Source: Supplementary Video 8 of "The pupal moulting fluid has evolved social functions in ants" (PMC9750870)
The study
The authors keep ant pupae alone or with nestmates, and use food dye to trace liquid from the pupae within the group. Most of the work is on the clonal raider ant Ooceraea biroi; other species are used for comparison.

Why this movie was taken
In some ants each pupa is enclosed in a silken cocoon. Here the species is Myrmecocystus mexicanus (subfamily Formicinae). Cocooned pupae were isolated for 1 day so that liquid could collect outside the pupa but inside the cocoon. Blue food dye was then injected through the cocoon into this liquid, and the cocoons were presented to adult ants. Blue marks the injected dye; it is not a stain for any cell or tissue. Adults of this species have a translucent cuticle, so colour inside the body can be seen from outside. The dark spot at the bottom of a cocoon is the larval meconium (waste expelled at the start of pupation), not dye. An arrow is added in part of the movie. The framing and lighting differ between the first and last frames. Frame interval, playback speed and scale are not given.

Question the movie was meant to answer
What do adult ants do at the dye-injected cocoons, and where is blue dye seen over time?

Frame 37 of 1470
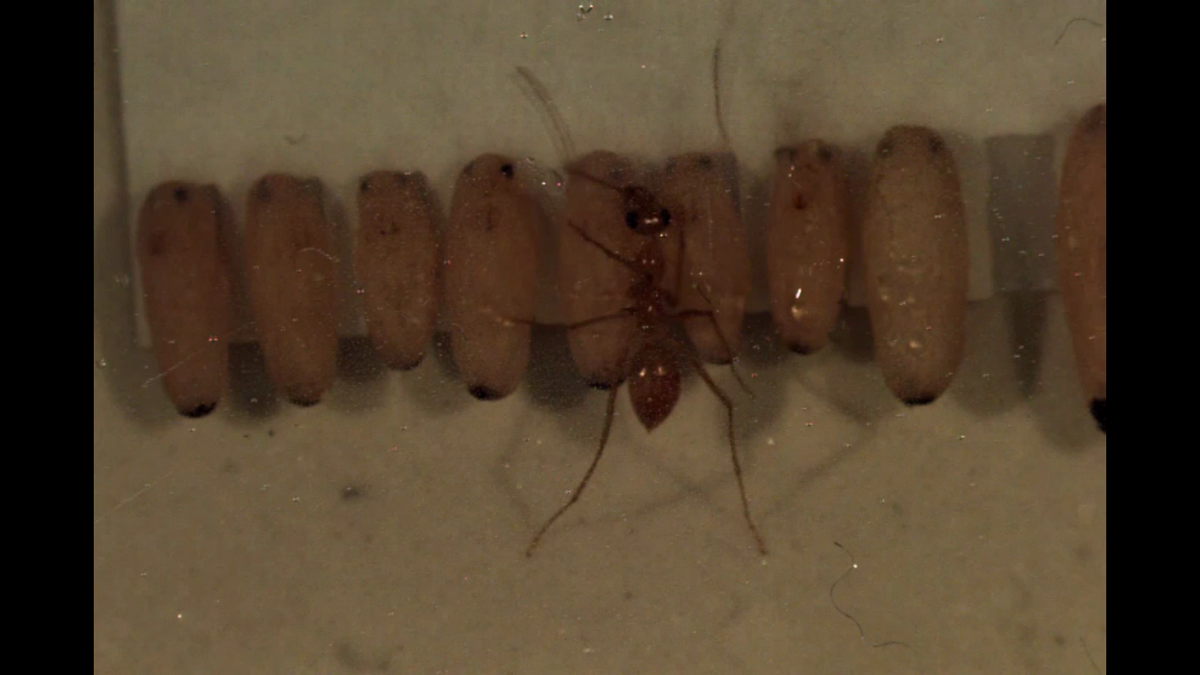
Each cocoon in this row holds a pupa of *Myrmecocystus mexicanus*, remodelling into an adult inside silk it spun as a larva. The meconium makes a dark cap at the lower end of most cocoons, so the opposite end should hold the pupa's head. A pupa cannot feed, defecate or clean itself. In other insects, moulting fluid secreted beneath the old cuticle is normally resorbed; in the clonal raider ant, it is released outside the pupa and nestmates drink it. One day of isolation should let any such liquid build up here, trapped by the silk. The injected dye tests whether adults can draw it through the cocoon wall. Swallowed liquid would go to the crop in the gaster, the social stomach from which ants feed nestmates, and should show through the translucent cuticle.

The system is at or near its starting state. One worker stands across the middle cocoons, antennae stretched beyond them, probably exploring; no drinking can be made out. Its gaster is small and shows no distinct dye. Small dark marks near the upper ends of several cocoons could be injection sites with dye, or pupal eyes seen through the silk; this dim, warm lighting cannot separate them, or exclude faint dye elsewhere.

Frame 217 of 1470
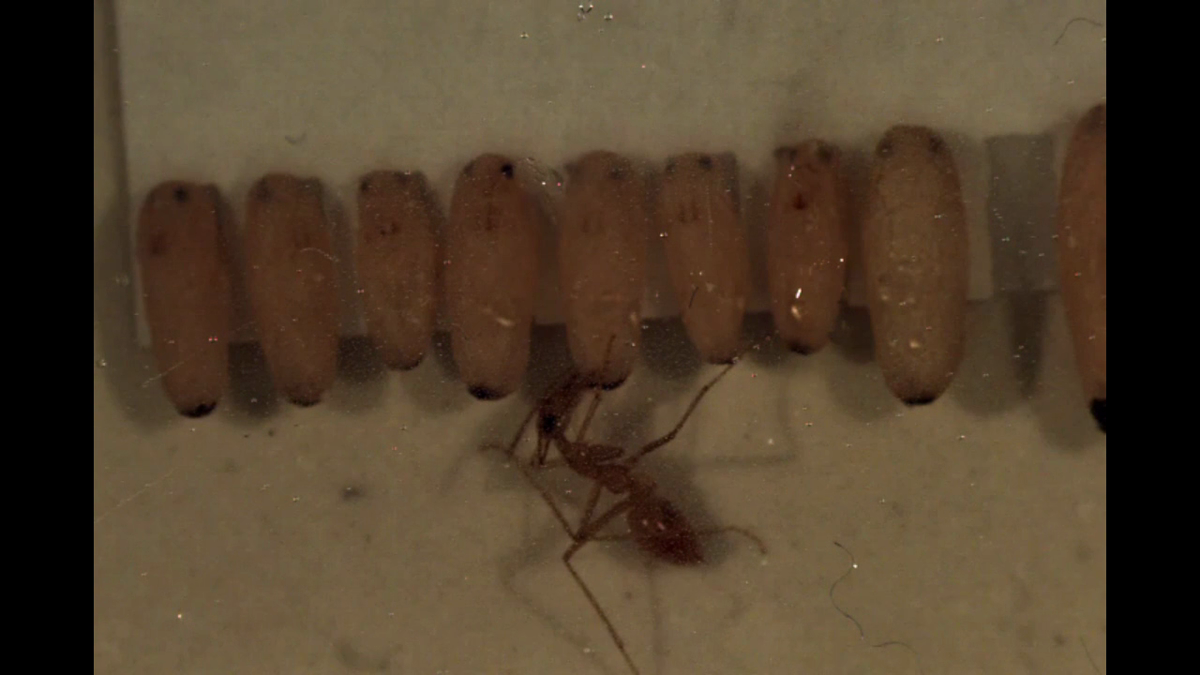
The worker leaves its stance over the cocoons early in the interval, turns, and brings the front of its head against one middle cocoon beside the meconium cap. It then holds that place for more than half of the interval, with only small movements of head and limbs. One foreleg rests on the same cocoon and another leg reaches the neighbour. Such a long hold with the mouth end at one spot suggests working at the silk, by licking or gripping, more than a passing touch. The mouthparts themselves cannot be resolved, and the antennae are swept back close to a foreleg, so antennal cleaning may also be going on; feeding is unproven. Ants recognise brood largely by touch and contact chemicals, so inspection alone could also hold it here. Its gaster neither swells nor gains distinct dye; its changed look fits the turned body.

The uncovered pupae show paired dark spots in several cocoons at the end opposite the meconium, better explained by pigmented compound eyes than injection sites. Finer central marks below may be darkening mandibles. If so, these pupae are well into development, though a single darker spot could still be dye.

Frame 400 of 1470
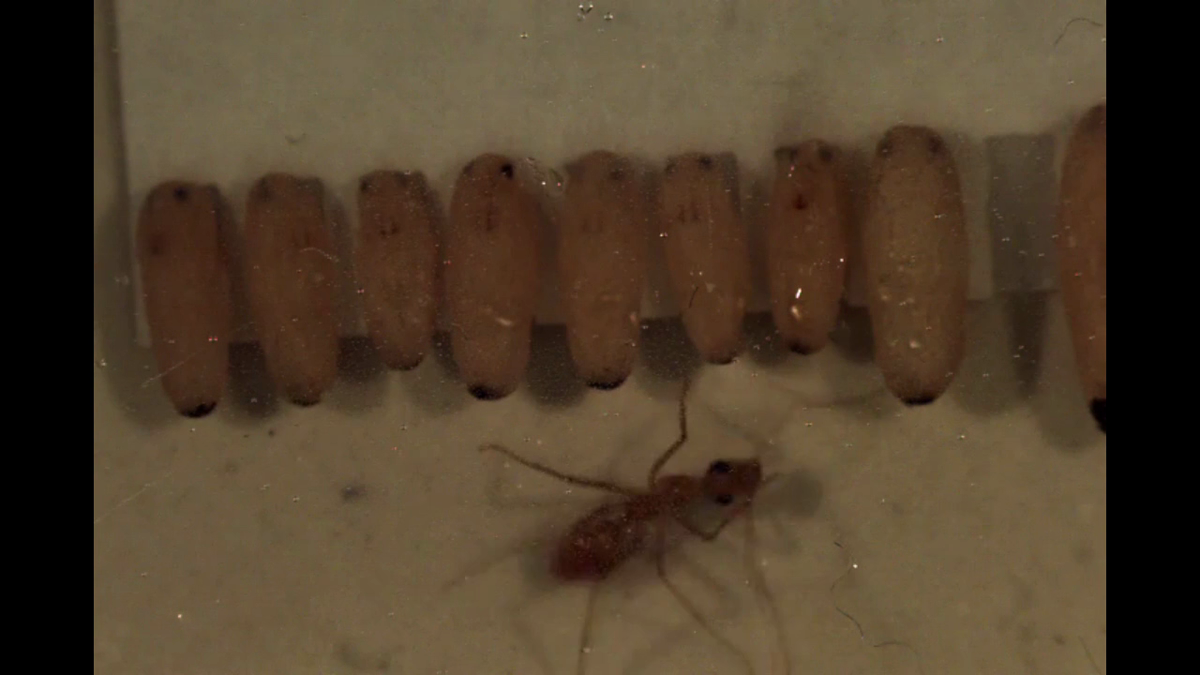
The worker stays at the same cocoon and moves its mouth from the flank to the tip before leaving. For about the first half of the interval it keeps its bent posture, the front of its head still at the silk beside the meconium cap. It then swings its head into line with the cocoon and holds its mouthparts at the meconium end, forelegs spread to either side, before turning away along the row. Working two sides of one end strengthens the case for attention to the cocoon over simple antennal cleaning, though some cleaning may have gone on too. Licking would bring taste receptors on the mouthparts to the silk and could draw up any liquid seeping through it. Gripping with the mandibles, as ants do to carry brood, is another possibility, but the cocoon is not moved.

If the worker drank, too little dye reached the crop to show: its gaster is still reddish-brown, with no clear blue or swelling. The cocoon and its meconium cap look intact afterwards, so there is no sign that the worker opened the silk. Contact is established; liquid transfer is not.

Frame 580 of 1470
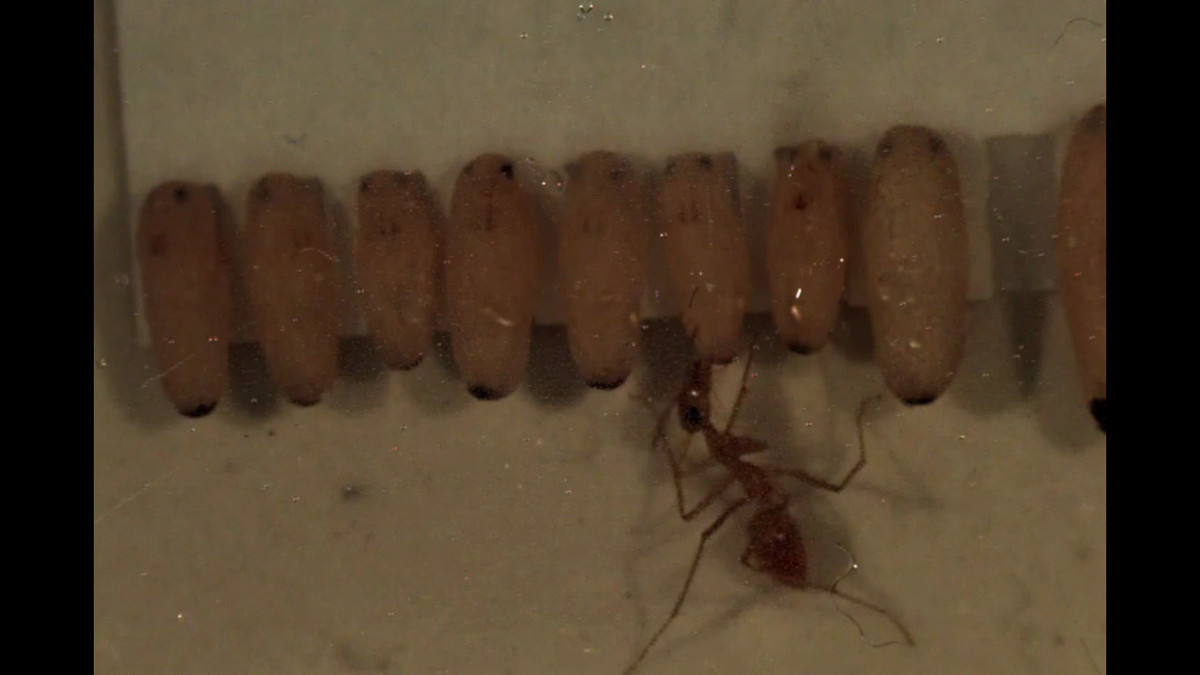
The worker samples along the row, then settles at a second cocoon, so its interest is not limited to one pupa. It walks over the cocoons toward the end of the row, antennae stretched ahead, turns back, brings its head briefly to one cocoon's lower end, and settles at the meconium end of the neighbour. There it keeps its mouthparts against the silk for at least the last third of the interval, while its head and body roll partly sideways around that contact.

Holding the mouth in one place while the body shifts suggests working at the silk rather than a passing touch. The worker could be licking, drawing seeped liquid in with the labium and pharyngeal pump, or gripping with its mandibles to move the brood, though the cocoon stays put. Chemical cues or moisture at this end may hold it there, but that is a guess.

Its gaster remains reddish-brown; its more angular outline fits the rolled body. Without visible dye in the crop, a repeat of the earlier long contact shows sustained interest in these cocoons, not yet drinking.

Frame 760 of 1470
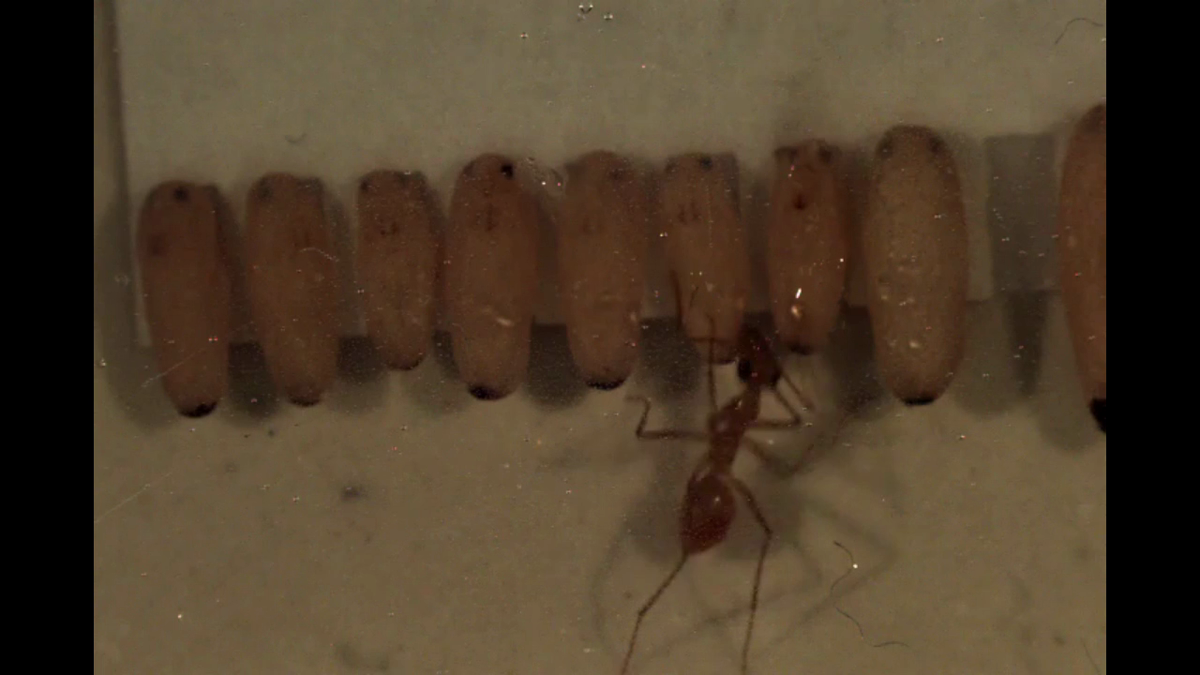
The worker works round the meconium end of the same cocoon, from one side to the other. It first rights itself with its head over the tip, then steps sideways with legs and antennae spread over this cocoon and its neighbour. It rolls onto its other side and tucks its mouth end into the gap between them, at or close to the first cocoon's far flank. The back of its head lies below the neighbour's meconium end and an antenna passes across that end, but the mouthparts do not clearly touch it. The worker keeps that posture for about half of the interval before turning upright.

Rolling probably brings the mouthparts against the curved side of the silk, which would suit licking seeped liquid, but also gripping with the mandibles. The row seems to rest on a strip that may hold it down, so cocoons that stay still do not count against gripping. The choice of end may reflect easy access rather than a cue from the pupa.

The gaster stays small and reddish-brown, and both cocoons look intact. Either little or no liquid has been swallowed, or the dye is too dilute to show in this light.

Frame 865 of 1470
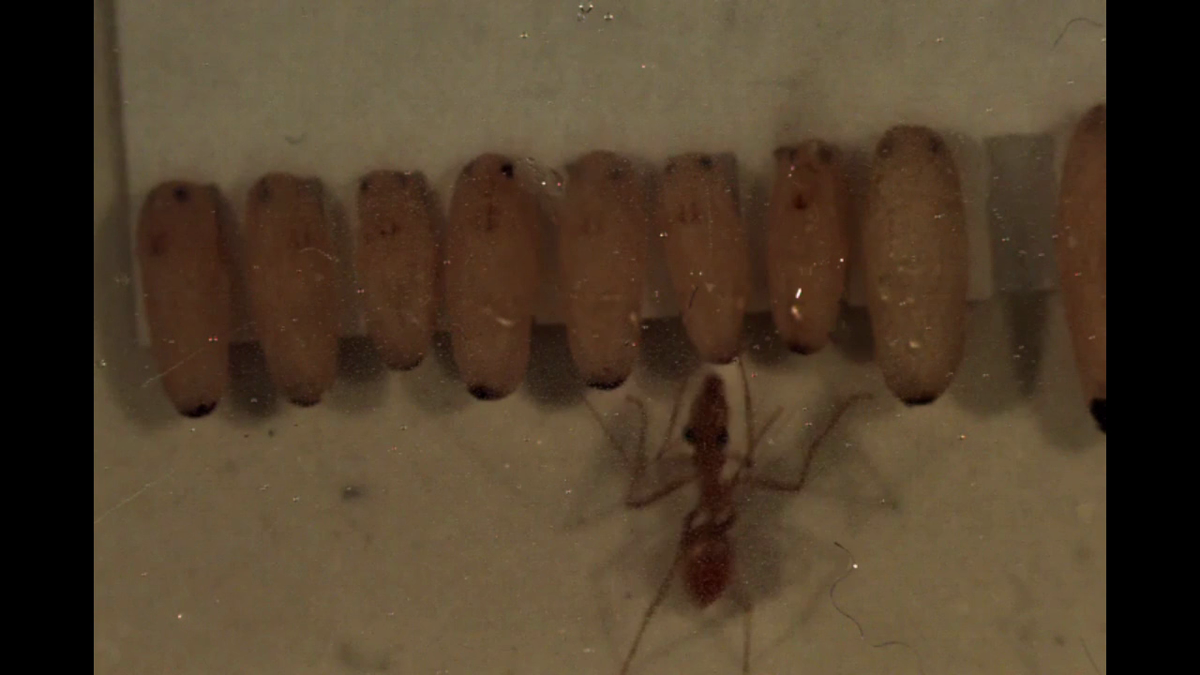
The worker stays with the same cocoon and probes around its lower end rather than holding to one point. It brings its head over the meconium cap, shifts back toward the gap beside the neighbour, then crosses to the opposite flank and stays there for about a quarter of the interval, bent forelegs around the tip. It then pulls away quickly and ends with its head extended toward the tip, mouthparts apparently just clear of the silk.

Trying several sides of one end fits a search by taste and touch for moisture or a place to grip. The brevity of each contact argues against a productive feeding site here, although ants can lick in short bouts.

The front of the gaster, where the crop lies, is less red than the rear. The same difference was there during the earlier contacts, so it is not a sign of newly swallowed dye; body colour or shading as the body tilts would explain it, and there is no swelling. The cap and silk look intact, so drinking remains unproven.

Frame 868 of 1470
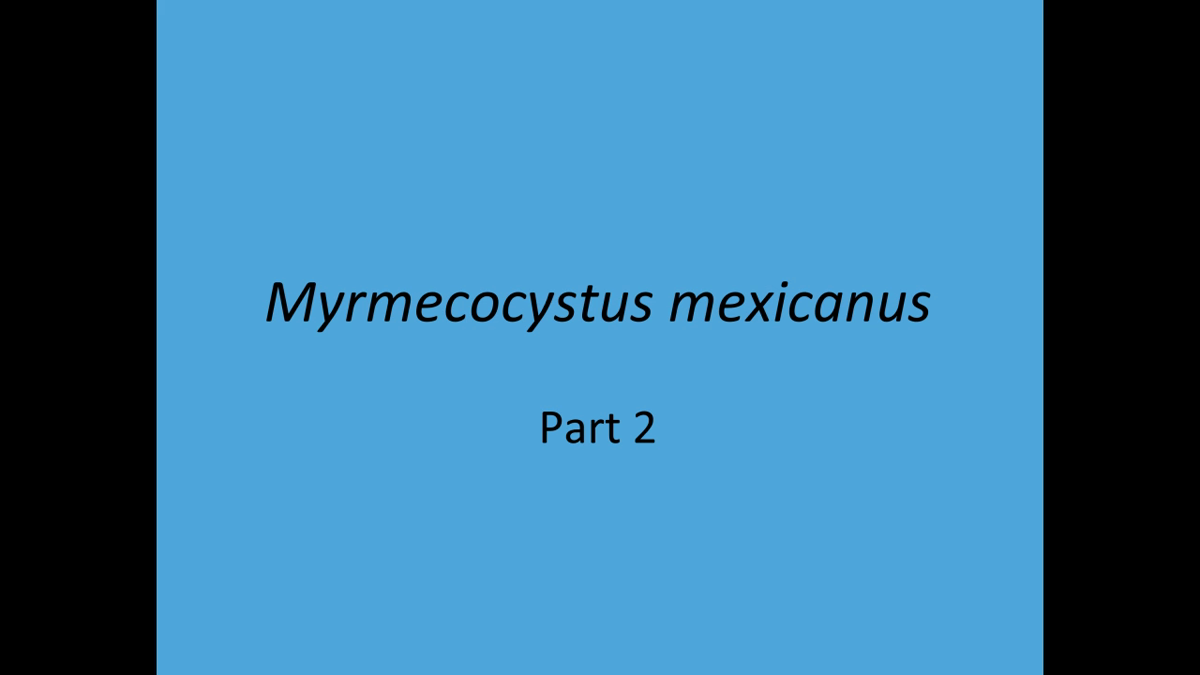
The ants and pupae are out of view: a title card ends the first part and announces a second with the same species, so nothing biological can be read from this interval. The first part stops with the worker still at the lower end of a cocoon, mouthparts at or just short of the silk. It leaves a worker that repeatedly brings its mouth to several cocoons, without opening one or showing distinct dye in its gaster.

What follows may involve other workers, other cocoons or a later time, so any dye seen next cannot be treated as the direct result of the contacts already described. The strongest evidence for drinking would be a worker holding its mouthparts to dye-bearing silk while blue appears in the front of its gaster, where the crop lies. Blue in a worker already at the start would show that it had swallowed dye, but not from which source.

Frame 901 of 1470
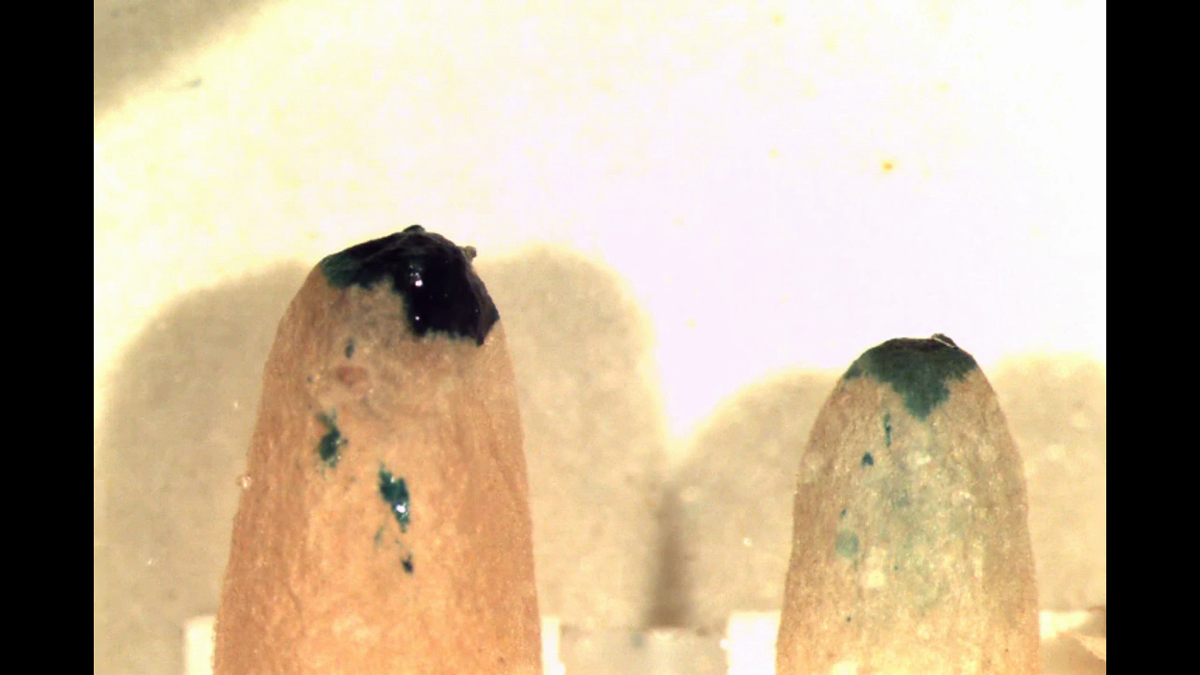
The dye-bearing liquid has a route to the outside here: dye stains the exposed ends of two cocoons, within reach of a worker's mouthparts, though no ant is in view yet. On the larger cocoon, the dark cap has a glossy, wet-looking face and a feathered dyed rim, as expected if liquid wicks between silk fibres. Separate patches lower down could be injection leaks or spots where the silk has soaked through.

The smaller cocoon has a paler, matt cap and a diffuse tint below it, probably diluted dye in the space between pupa and silk. Its cap may have dried, or simply received less dye.

The cocoons' other ends are out of view, so meconium may contribute to the larger dark cap, but it would not give the dyed margins. These leaks also limit the test: a worker could drink here without drawing liquid through intact silk. Dye spread is the starting condition of this part, not a change seen happening.

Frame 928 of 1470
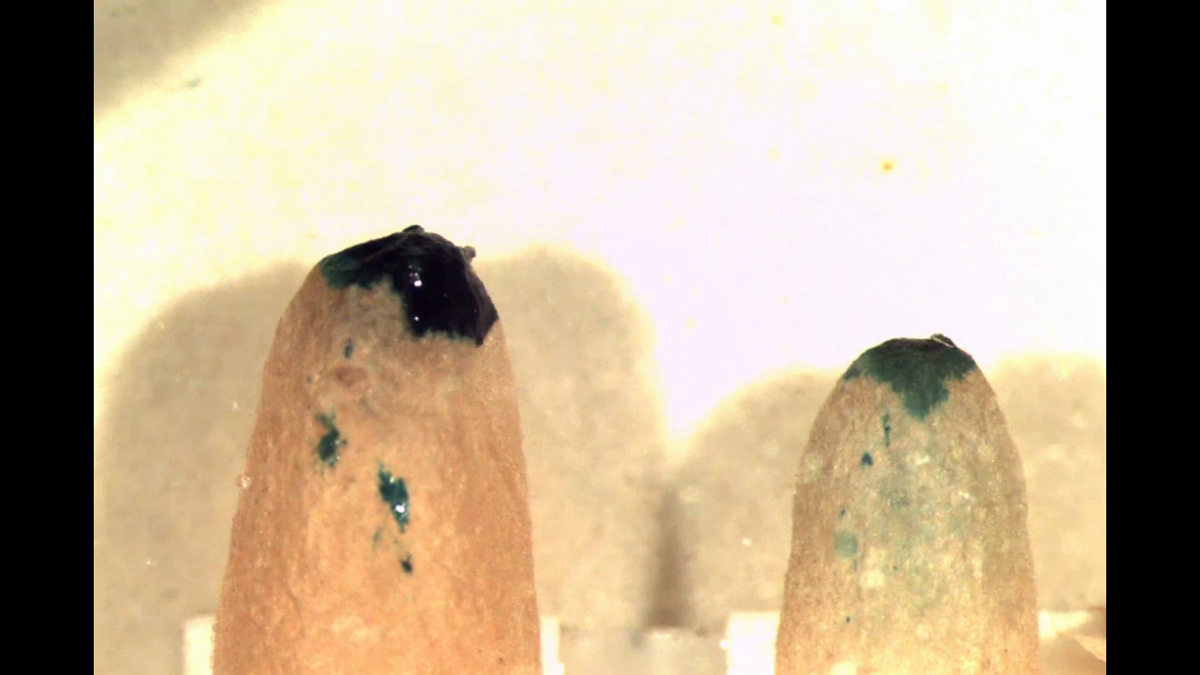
The two cocoons show no visible change, and no ant has come into view, so this interval serves as a short baseline without contact. The dyed margins on the larger cocoon keep the same feathered edges, and the smaller cocoon's diffuse tint neither spreads nor fades. Dye is therefore not moving through the silk fast enough to see here. Capillary spread has probably slowed as the fibres around each patch filled or the liquid dried, though with the playback speed unknown, slow seepage cannot be excluded.

The larger cocoon's cap and one lower patch stay glossy, which suits standing liquid a worker could lick, but a dried dye film could shine too. No movement of the pupae can be seen through the silk. If dye patches shrink or pale once a worker's mouthparts reach them, removal by the ant would be a better explanation than passive spread.

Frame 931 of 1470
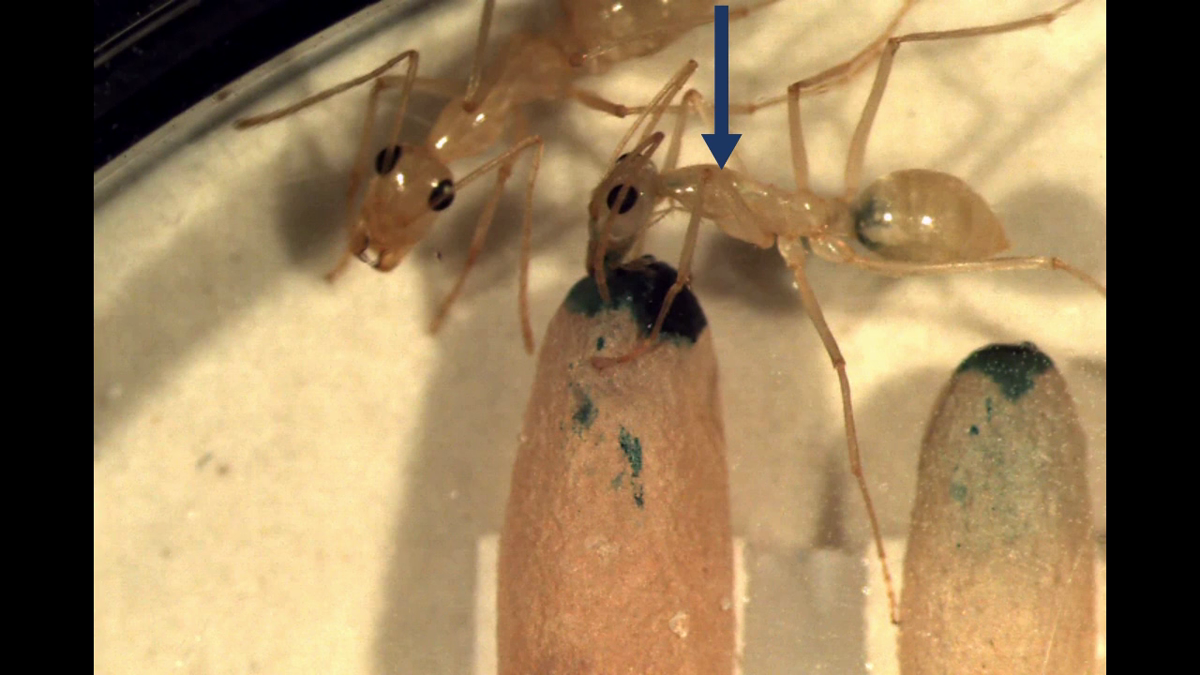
A worker now holds its mouthparts against the dyed cap of the larger cocoon while dye shows inside the front of its gaster, where the crop lies. This pairing is the strongest evidence so far that adults drink the cocoon liquid. Its bent head and forelegs braced on the silk suit licking, in which the labium gathers liquid and the pharyngeal pump drives it down the oesophagus, through the thorax and narrow waist, to the crop. The lower face also looks tinted, which could be dye in the mouth or on its surface. The arrow points at the thorax, perhaps marking this route, but no dyed thread is clear there yet.

The scene cuts here, so the start of feeding is missing, and the dye already in the crop came from earlier, unseen intake. A second worker nearby shows no dye in its head or the visible part of its gaster, making dyed crops unlikely to be a lighting effect. The dye patches match the same cocoons, but changed lighting prevents judging whether any liquid has been removed.

